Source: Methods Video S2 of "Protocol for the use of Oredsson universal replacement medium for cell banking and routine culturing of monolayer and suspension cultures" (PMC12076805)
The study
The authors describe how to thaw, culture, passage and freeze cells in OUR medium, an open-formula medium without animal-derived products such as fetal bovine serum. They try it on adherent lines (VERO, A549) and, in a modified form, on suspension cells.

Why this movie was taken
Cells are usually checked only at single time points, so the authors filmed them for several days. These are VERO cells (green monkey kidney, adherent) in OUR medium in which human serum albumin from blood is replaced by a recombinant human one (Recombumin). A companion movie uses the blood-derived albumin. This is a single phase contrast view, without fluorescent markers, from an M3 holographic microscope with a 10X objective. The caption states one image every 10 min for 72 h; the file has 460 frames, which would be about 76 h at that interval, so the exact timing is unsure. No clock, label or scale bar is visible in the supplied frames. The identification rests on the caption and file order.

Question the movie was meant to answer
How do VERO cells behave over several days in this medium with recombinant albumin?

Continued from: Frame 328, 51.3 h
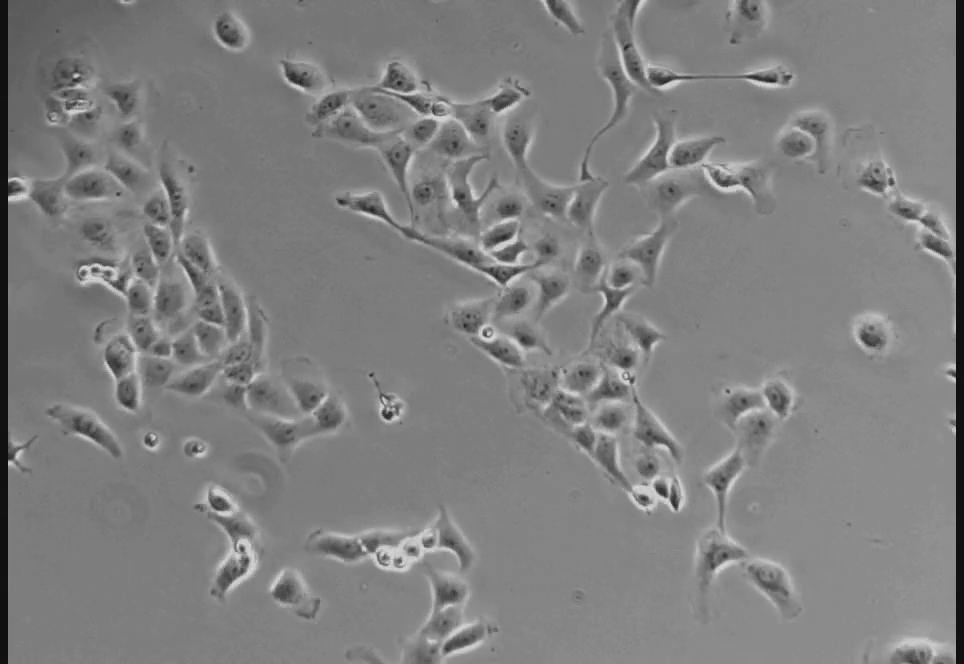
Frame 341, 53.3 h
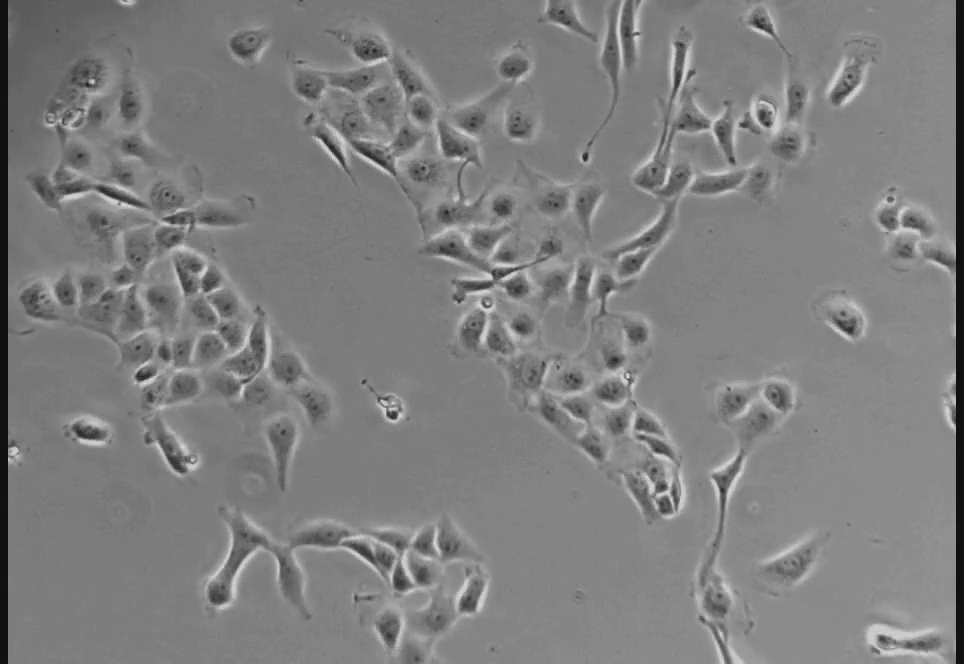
The daughters of the recent divisions now respread and rejoin their groups. The beaded bodies in the lower chain flatten by 51.9 h and slender cells lie side by side there by 52.4 h; those on the band's left flank likewise give way to small attached cells. Cortical blebbing around cytokinesis, followed by respreading, explains this best. Small bright cells at the island's lower tip also flatten, so division is plausible there too. A further cell, in the upper-left colony, draws in at 52.1 h and is two or more small dark bodies by 52.4 h, flattening again within an hour.

The upper-right daughters lose their bridge by 51.6 h and separate, consistent with abscission. Migration keeps redistributing cells: one member of the lower-left pair detaches, crawls up and reaches the band by about 53.0 h, apparently picking up a small round body on the way, on its surface or by engulfment. Its former partners stretch out and touch the lower chain by 53.0–53.3 h. Meanwhile, a teardrop cell pulls free of the band's lower corner, and the upper-right spindle cell's tail releases from the island.

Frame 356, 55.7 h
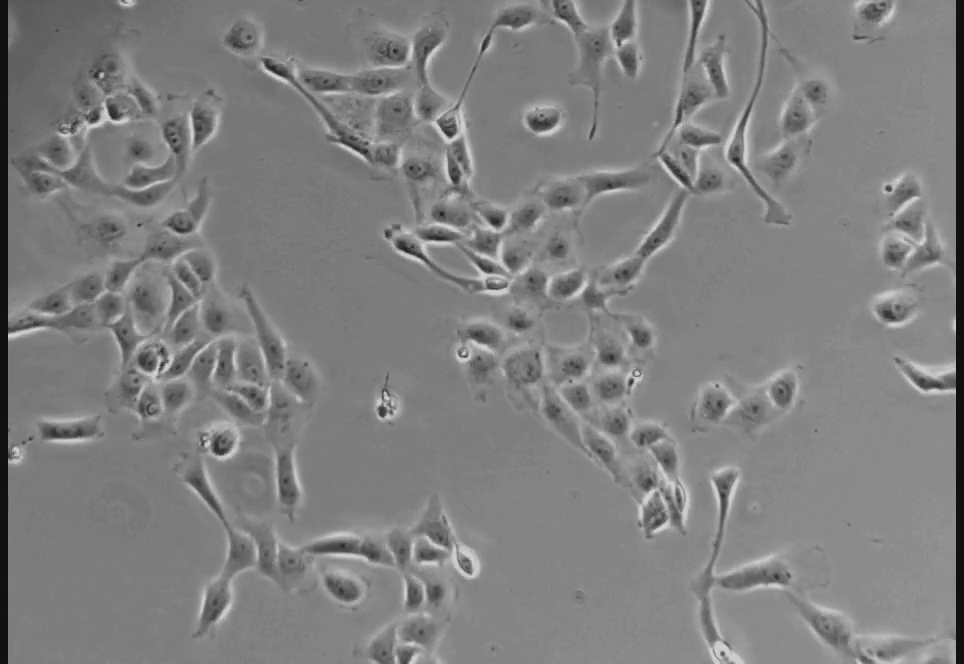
The population is still trading contacts rather than closing into a sheet. An island cell extends an arm that meets the upper-right group by 55.7 h, while that group's arc to the right comes apart. Above, another cell crawls off the island to meet cells beyond, still tethered by a long tail, and its former companion stays behind as a compact single cell. A spindle cell that had slipped off the upper-left edge reattaches and stretches outward. At lower right, a chain cell lets go of the small trio around 55.2 h as two migrants join it below. On the left, the teardrop cell regains the band.

Two cells divide inside the island's neck and just below it almost together. One draws in at 53.5 h and is two compact daughters by 53.8 h, which elongate side by side by 54.6 h; the other draws in at 53.6 h and has split by 53.9 h. Both split within about half an hour of contracting and stay among their neighbours. The cell carrying the small body is round by 54.1 h and bright again at 55.7 h, one in the lower chain has just rounded, and another inside the band is blebbing. Mitosis, stress or death remain open for these three.

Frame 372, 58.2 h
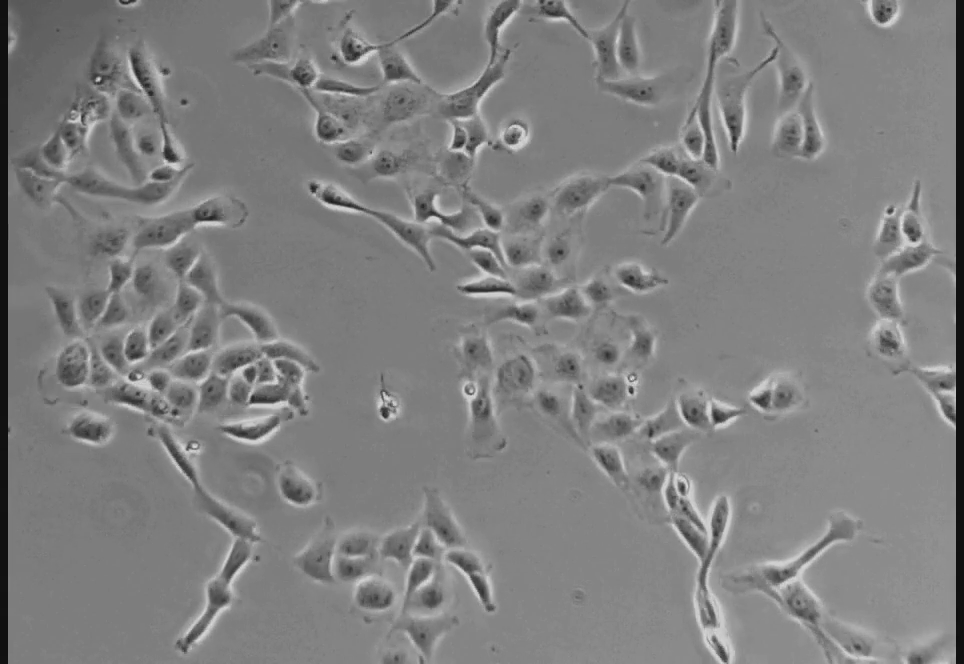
The cells are dividing and regrouping together, and several suspected mitoses now hold up. At the lower left, a chain cell pulls free, is round at 57.1 h, a doublet at 57.4 h and two elongated cells by 58.2 h. On the band's right flank, a spread cell draws in and is two bright round cells at 56.5 h before flattening outward; in its lower right corner at least two more cells split between 56.5 and 57 h, which crowds that corner with small cells. Last note's rounded lower-chain cell gives way to two slender neighbours. The blebbing spot inside the band resolves differently: one rounded cell flattens without splitting, while a dark, ragged body beside it shrinks to a small dense remnant by 56.5 h. Local cell death or loss of a fragment fits this better than mitosis.

The small body carried earlier ends up outside its carrier, which weakens engulfment.

Traction keeps rewiring contacts: a cell crosses from the upper-left colony to the central network by 56.5 h and leaves its old neighbours by 56.9 h. The small trio joins the island by 57.4 h, but its outer part has let go by 58.2 h. The lower chain splits, and the island loses one side of its upper-right loop.

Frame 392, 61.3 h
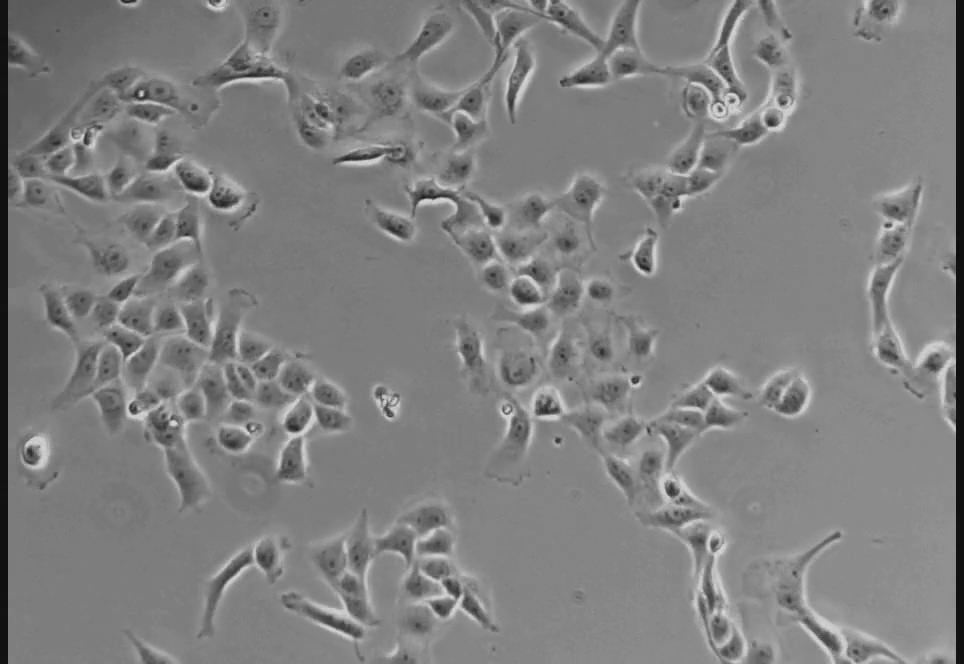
The left band is now gaining cohesion as well as cells, although its neighbours still pull apart. The crowded daughters at its lower right spread into a compact patch of polygons by 60.9 h, and two single cells crawl in and attach along its lower edge. One limb cell does the reverse: it stretches toward the upper-left colony, leaves its tether around 60.2 h and settles there. A lower-left rim cell crawls away on a long tail, then rounds by 61.3 h, from recoil or approaching mitosis.

Rounding need not mean division: the outer strand cell left of the island rounds on release at 58.7 h, respreads and joins the upper network undivided. Other cells do divide. In the lower cluster a cell draws in and is two by 59.6 h. At the island's right arm one rounds at 59.1 h, is a doublet by 59.3 h and gives slender daughters.

The upper-right group loses the island by 59.3 h but links outward to other cells by 60.2 h. There a cell rounds by 60.4 h and splits into two separate bright spheres by 60.9 h, so the small bright bodies are new daughters, not shed blebs or death fragments.

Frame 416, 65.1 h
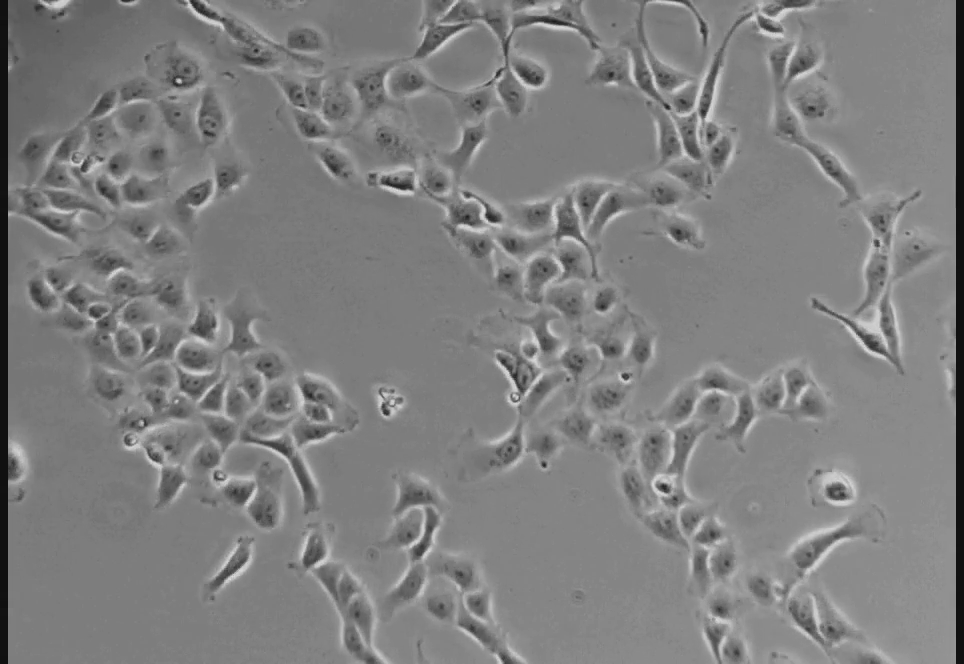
The left band is now gaining cells while holding together. A cell inside it draws in at 62.0 h and splits by 62.3 h, with the daughters kept in the sheet. Its lower patch stays packed as polygons, so junctional cohesion probably withstands local traction better there.

Elsewhere, tension still decides which links last. The upper-right group regains the island by about 63.2 h, closing a loop of cells around bare plastic. Beyond the right arm, one of two closely joined cells rounds at 61.5 h and splits by 61.6 h; the resulting trio flattens and joins the arm's tip. One upper-left cell stretches toward the upper network until 64.5 h, then lets go and respreads as a broad cell by 65.1 h. The lower cluster splits into two chains.

The rim cell that rounded at 61.3 h stays thick yet keeps crawling, without dividing in view, which favours poor adhesion over mitosis. Another thick cell leaves the right-hand chain similarly. That chain's rounded lower end respreads as a spindle by about 63.5 h beside a second spindle that was already there, so it had not divided.

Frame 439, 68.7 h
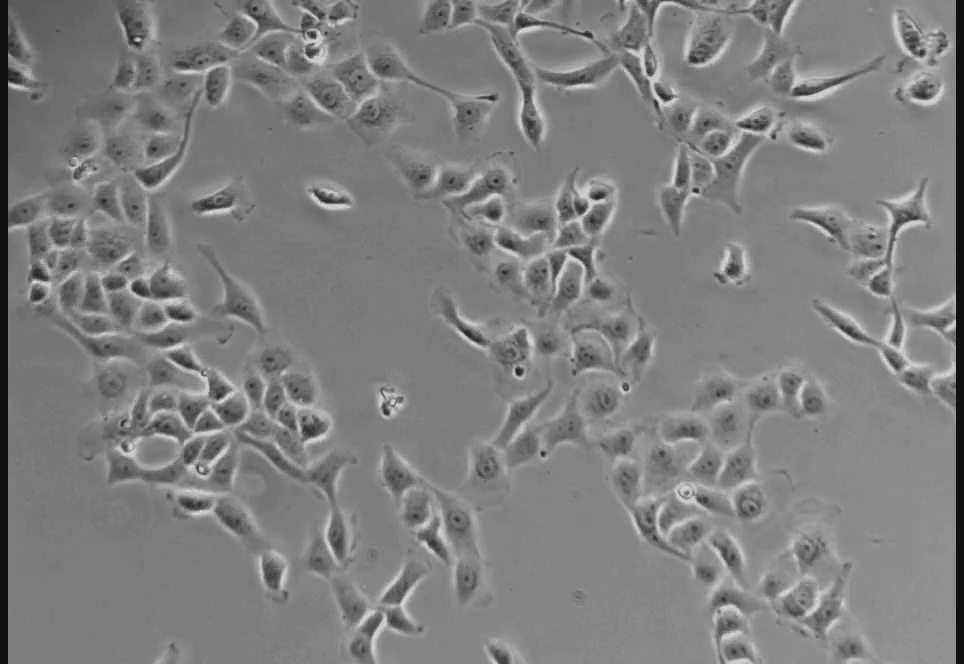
Cells are now packing locally while the larger network tears. Traction splits the island from the upper network: its right connection opens by 66.4 h and its left by about 67.5 h, breaking the loop. The upper-left colony instead joins that network. Below, the right arm's cells fill their arch with polygons, and a thick single cell attaches there and flattens, showing recovered adhesion. The left band also crowds, yet its lower edge encloses bare plastic by 67.5 h; the smooth, curved border suggests shared actin tension.

Division continues in loose and packed groups alike. At the right-hand chain's lower end, one spindle rounds and splits at 65.4–65.6 h and its neighbour follows by 65.9 h, so a bright cluster of four small cells forms and then spreads. In the upper-right group a cell rounds at 67.3 h, is a doublet at 67.5 h and gives slender neighbours. The island's upper right tip splits at about 68.1 h and a cell at the band's left side at about 68.6 h. A doublet in the upper network, by contrast, stays round from about 65.7 to 68 h before it flattens.

Rounding again proves ambiguous: one cell leaves the island, rounds at 66.4 h and respreads undivided. Two blebbing cells at the upper right remain unresolved.

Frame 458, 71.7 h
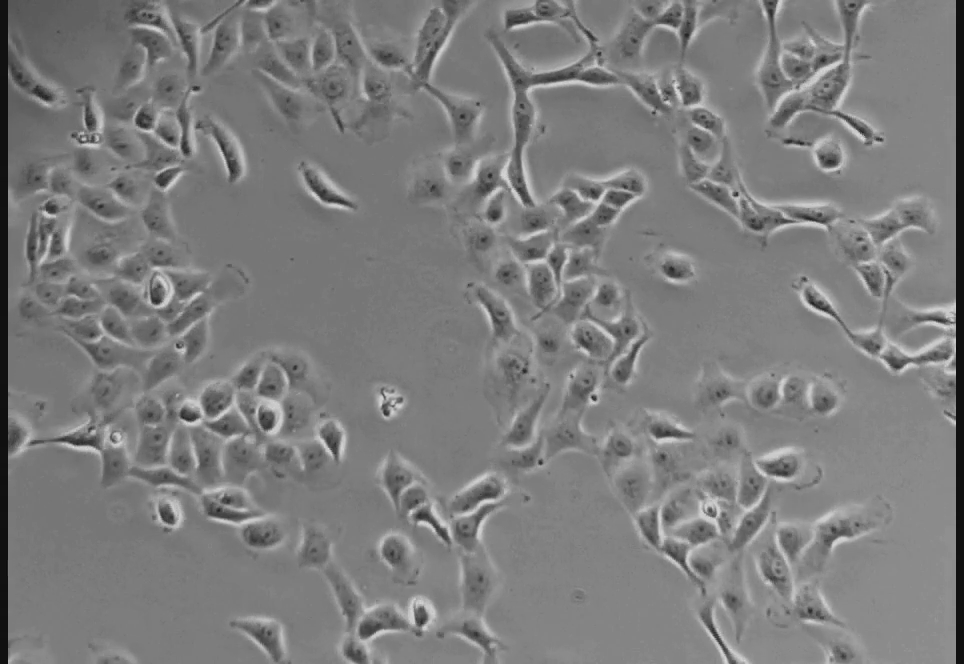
The left band's hole is pulled wider, then filled by crawling. Its smooth rim does not draw in: the bare area more than doubles between 68.9 and 70.1 h as neighbours stretch. From about 69.8 h a thin cell edge advances into it from the upper right; spread cells cover roughly half by 70.5 h, only a crescent is bare at 71.2 h, and a slit remains at 71.7 h. Protrusion from one side probably matters more than ring-like contraction here. A single cell also joins the band's flank by 70.3 h, although its upper and lower parts pull apart between themselves.

Traction still trades links. The lower chain loses the band by 69.2 h, while the upper network regains the island around 70.3–70.7 h and the upper-right group bridges to the right-hand cells by 70.7 h.

The right-hand side divides in a burst: a cell near the upper right rounds at 68.9 h and is a doublet by 69.2 h, and splits follow in the right-hand chain at about 69.3 h and the upper-right group by 69.5 h, with daughters flattening by 70.3 h. The upper-left colony shows another at 71.2 h. The unresolved blebbing cells at the upper right also respread, arguing against death. Two round cells inside the band persist without visible splitting, one since 69.2 h, so delayed mitosis or crowding off the plastic remains possible.

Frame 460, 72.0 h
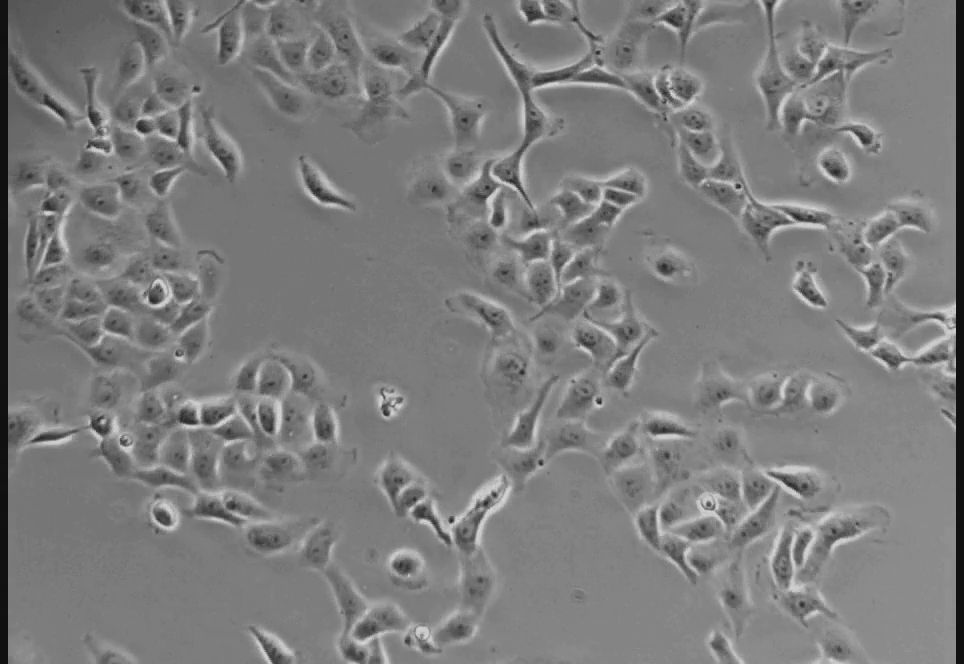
Migrating cells now rebuild a nearly continuous bridge from the left band to the main island through the lower chain. Three gaps narrow or close within about 20 minutes: a band cell and the chain's upper cell extend toward each other until they seem to touch, the chain's lower cells meet around a small bright cell, and another cell stretches into a long strand that reaches the island's tip by 72.0 h. The last slit of the band's hole is also covered now, leaving columnar cells side by side. Fast actin protrusion probably makes these links, but whether junctions will hold them is unknown.

Elsewhere, tethers fail. A right-hand cell loses its long tail to the chain between 71.8 and 72.0 h and becomes compact, consistent with recoil. The spindle below the island's right arm also lets go. The strand at the left margin parts by 71.8 h, but a cell there stretches back to the band's edge by 72.0 h, a rupture and repair within minutes.

In the band's lower patch, a round cell narrows and begins to flatten without visible splitting, favouring temporary loss of adhesion or crowding over mitosis. The upper one remains round and unresolved.

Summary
VERO cells grip the plastic, crawl, meet neighbours and divide, and these activities compete. Phase contrast shows shape only, so the roles of integrins, actin and cadherins are inferred. Most round cells spread within about 4 h, a few only by 17.6 h. Division begins early: attached cells round and split at 0.3–3.5 h, an isolated cell does so at 11.5–12.4 h, and at least 40 divisions can be followed afterwards, some in near-synchronous bursts as at 50.5–51.3 h. A typical cell rounds, splits within about half an hour, and its daughters respread on a thin bridge before separating. Islands grew by both merging and division, becoming polygonal patches by 22–30 h, but links repeatedly stretched, snapped and re-formed, probably because traction outpulled young junctions. From about 58 h the left band held its new cells better, and crawling cells closed a hole in it by 72.0 h. At that time the cells form a broad, porous network with much bare plastic, not a closed sheet. All times assume the uncertain frame interval.

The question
Partly answered. In recombinant-albumin medium, VERO cells attach, spread, migrate, divide and form local epithelial patches over about three days. By rough eye count, nearly 60 cells become around 200, and the textured, cell-covered area rises about fourfold. Divisions throughout show that proliferation contributes, although cells also cross the field edges. Widespread death is not visible, though an unspread doublet shrivelled, one spot in the band left a dense remnant, and spreading and cycling were uneven. In the companion field with blood-derived albumin, cells also attach, crawl and form polygonal islands; from a similar starting cover it about doubles by its last frame, while this field more than triples in the same number of frames. With one field each, no replicates and uncertain intervals, that does not show which albumin is better. There is also no serum control, no reliable doubling time, and no evidence on confluence or long-term passaging.

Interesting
1. Contacts are strikingly reversible: bridges broke and re-formed within hours, as at 41–48 and 65–72 h, and once a mitosis itself broke a ring of cells, when the daughters recoiled at 46.6 h. The published formula contains growth factors, including epidermal growth factor [PMC10313884], which might promote scattering, or low density may simply leave junctions immature. The turnover is clear, the cause uncertain. Cadherin imaging, growth factor or calcium titration and a density series would test this.

2. Rounding often did not mean division: one cell rounded at 3.9 h and respread by 10 h, another rounded on release at 58.7 h and rejoined the network undivided. Loss of adhesion is known to cause interphase rounding that superficially resembles mitosis [PMC10165398]. A complete lack of attachment proteins is an unlikely reason, because the published formula includes fibronectin, collagen, laminin and vitronectin [PMC10313884]; recoil after a tether breaks or uneven coating of the plastic remains possible. I am fairly confident about the behaviour, less about the cause. A DNA or cell-cycle reporter with graded fibronectin would separate weak adhesion from mitosis.

3. The hole in the left band had a smooth, curved rim (67.5 h) but widened until about 70.1 h, and a crawling edge from one side then filled it by 72.0 h. Protrusion probably dominates over ring contraction, with moderate confidence; in other epithelia both act together and gap shape sets their balance [PMC4510701]. Live actin and myosin imaging, with Arp2/3 or myosin inhibition, would discriminate.

